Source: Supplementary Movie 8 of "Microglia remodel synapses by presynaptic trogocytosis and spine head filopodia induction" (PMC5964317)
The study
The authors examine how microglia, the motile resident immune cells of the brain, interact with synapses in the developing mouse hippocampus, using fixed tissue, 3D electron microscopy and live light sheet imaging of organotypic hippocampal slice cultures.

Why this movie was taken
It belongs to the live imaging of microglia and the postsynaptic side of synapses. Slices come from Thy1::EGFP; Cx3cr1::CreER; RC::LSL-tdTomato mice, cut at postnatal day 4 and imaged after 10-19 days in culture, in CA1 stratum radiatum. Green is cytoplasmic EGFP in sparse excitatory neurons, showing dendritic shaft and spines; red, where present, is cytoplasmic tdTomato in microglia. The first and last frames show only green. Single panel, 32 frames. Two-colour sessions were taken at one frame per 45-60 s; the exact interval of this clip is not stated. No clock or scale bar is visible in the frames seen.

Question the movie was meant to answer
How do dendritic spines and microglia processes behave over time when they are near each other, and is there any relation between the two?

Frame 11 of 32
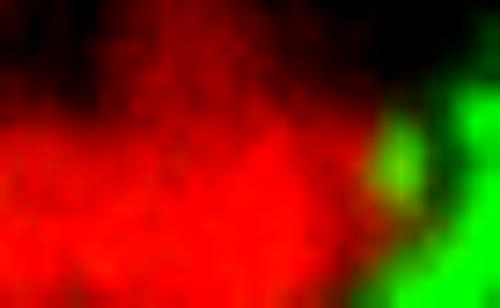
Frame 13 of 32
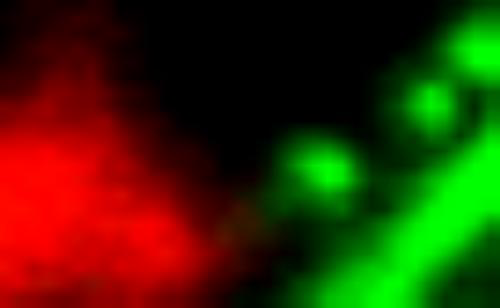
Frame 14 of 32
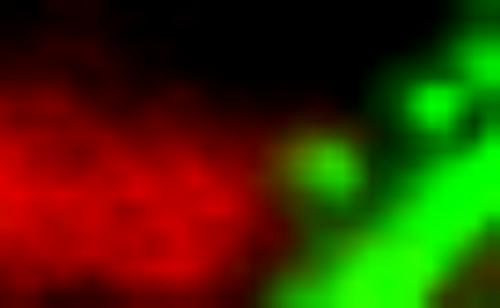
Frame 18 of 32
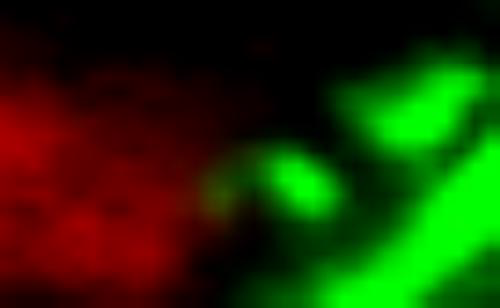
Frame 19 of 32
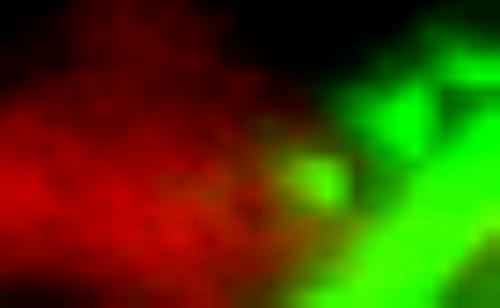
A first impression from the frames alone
The filopodium tip may have formed by frame 12, straight after the first broad contact, and then swung around the head. The notes treat the faint mixed-label patch in frames 12-13 as separate from the filopodium first recognised in frame 16, because its direction differs. By eye, the patches in frames 12, 13, 16, 17, 18 and 20 all lie about one head diameter from the head centre. Their direction mostly shifts from the shaft-facing side toward the microglial side. One pre-existing tip that pivots, or is carried by the moving microglial edge, would explain this as well as two protrusions would. It would move onset back from frame 16 to within about one frame of the broad overlap in frame 11, changing the inferred contact-to-protrusion delay. The weak points are frames 14-15, where no distinct patch is resolved, and the chance that the patch is a separate EGFP neurite at the focal edge.

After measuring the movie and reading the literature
An early, brief nub precedes the spine's filopodium
In one filmed spine, a faint nub on the spine head faces an arriving microglial process in a single frame, drops out of view in the next, and the obvious filopodium follows, so one tip swinging steadily around the head is not shown.

The test that would decide this, a plane-by-plane look at the raw green stack in frames 12-15, cannot be run on this movie. What follows rests on one spine and one event.

A microglial process arrives at a spine that later grows a filopodium, obvious from frame 16. Did the tip already exist in frame 12 and swing around the head?

The faint patches are green signal. The core of the process has almost no green in frames 12-20 apart from noisier frame 19, while the patches have a green-to-red ratio of about a quarter or more. The Methods describe thresholding green against residual microglial YFP, which could erase dim protrusions.

Frame 12 goes against the early onset. Its patch joins the shaft at least as well as the head, and it fails a test for a head-linked stub. Similar shaft haze is present in frame 9. Frame 13 is different: a ridge runs out from the head with dark space toward the shaft, and it passes the test at 9 of 9 head-centre positions, while 0 of 12 earlier frames pass. I set those thresholds after looking, and the test also misses the filopodium that is plain in frame 18 and the diffuse one in frame 19.

The steady swing is not supported. Between frames 13 and 14 the head hardly moves, yet green at the stub's position falls from 26-30 to 1-2, leaving a weak shoulder elsewhere. Frame 15 shows a marginal bump (5 of 9), frame 16 a bright stub. Direction shifts from about 225 to 180-190 degrees by frame 17, is flat afterwards, and shows no relation to the nearby microglial signal in eight points. How much of that shift is motion of the head itself could not be separated.

The best reading is a brief nub that retracted and returned, or briefly left view. Two nubs, or shaft material, remain possible. That microglia caused it is untested, and the authors themselves say force and growth cannot be told apart.

In Movie 7 a shaft filopodium also fades and changes bearing, but a spine-head stub cannot be tested there: 0 of 1 repeats.

By eye, Fig. 6e shows this same event from frame 14, with the first arrowhead at frame 16, so directed spine-head filopodia are the paper's own finding. Short-lived spine protrusions, sweeping filopodia and minute-scale responses to microglia are also in print. What remains is narrow: for this spine, onset may be about three frames earlier than drawn and may include a false start.

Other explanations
1) One continuous tip pivoting from frame 12 (first reader), about 15%. For: similar radius, net drift from about 225 to 180-190 deg. Against: frame 12 is not head-linked (0/9), frame 14 empty with the head still, no trend after frame 16, no relation to local red direction. It survives only if dim EGFP was removed: the Methods say green noise and residual microglial YFP were measured in microglia and thresholded out at +40%. Whether this was applied to this movie is inferred. Frame 15 keeps G 18-19 at R about 140-148, so erasure is not automatic.

2) Shaft-borne or out-of-focus EGFP in frames 12-13, about 25%. For: frame 12 shaft bridge, frame 9 haze, shaft-edge shifts. Against: frame 13 has a shaft valley and head ridge, stable to centre jitter. For frame 12 alone this is the better reading.

3) Two unrelated head protrusions, about 7%; a projection cannot separate this from re-extension.

4) Residual microglial YFP or display artefact, about 3%. G/R in patches is about 0.25 or more against about 0.01 in the red core.

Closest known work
Nearest: PMC5964317 (source, opened): same spine and filopodium, first arrowed at frame 16. Left as new: only a fainter head-linked stub at frame 13 and its loss in frame 14, in one spine.
PMC5007295 (opened, passages): microglial contact then dendritic filopodia, typically within 10 min, median latency 3 min, in vivo. The 2-5 frame delay here is in that range; not spine heads.
PMC9895827 (opened, passages; review): most spinules on spine heads are small, short-lived (<60 s) and exploratory. A one-frame stub is the same kind of event; there not tied to microglial contact in the passages on lifetime.
PMC8960877 (opened, passages): filopodia tips sweep and rotate in many cell types; swinging itself would be ordinary.
PMC4840984 (opened, passages): spine head protrusions form directionally within about 10 min of glutamate; no microglia in the passages read.
PMC7470825 (opened, passages): spine-head filopodia after photodamage with microglia; no minute-scale onset in the passages read.

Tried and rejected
Uniform crosstalk as the source: rejected. Tip position in dendrite coordinates, to separate head motion from tip motion: shaft and neighbour registrations disagreed or correlated poorly (0.75-0.90) in several frames, so used only for frames 13-14, where they agree within about 2 px (correlation 0.96). So how much of the angle drift is head motion remains untested. Tip angle against local red direction: no correlation, low power. Base-rate test for head-linked stubs: 0 of 12 frames 1-12, but it misses visible frame 18 and diffuse frame 19. Native pixel size from power spectrum: uninformative. Raw stack test: not possible.

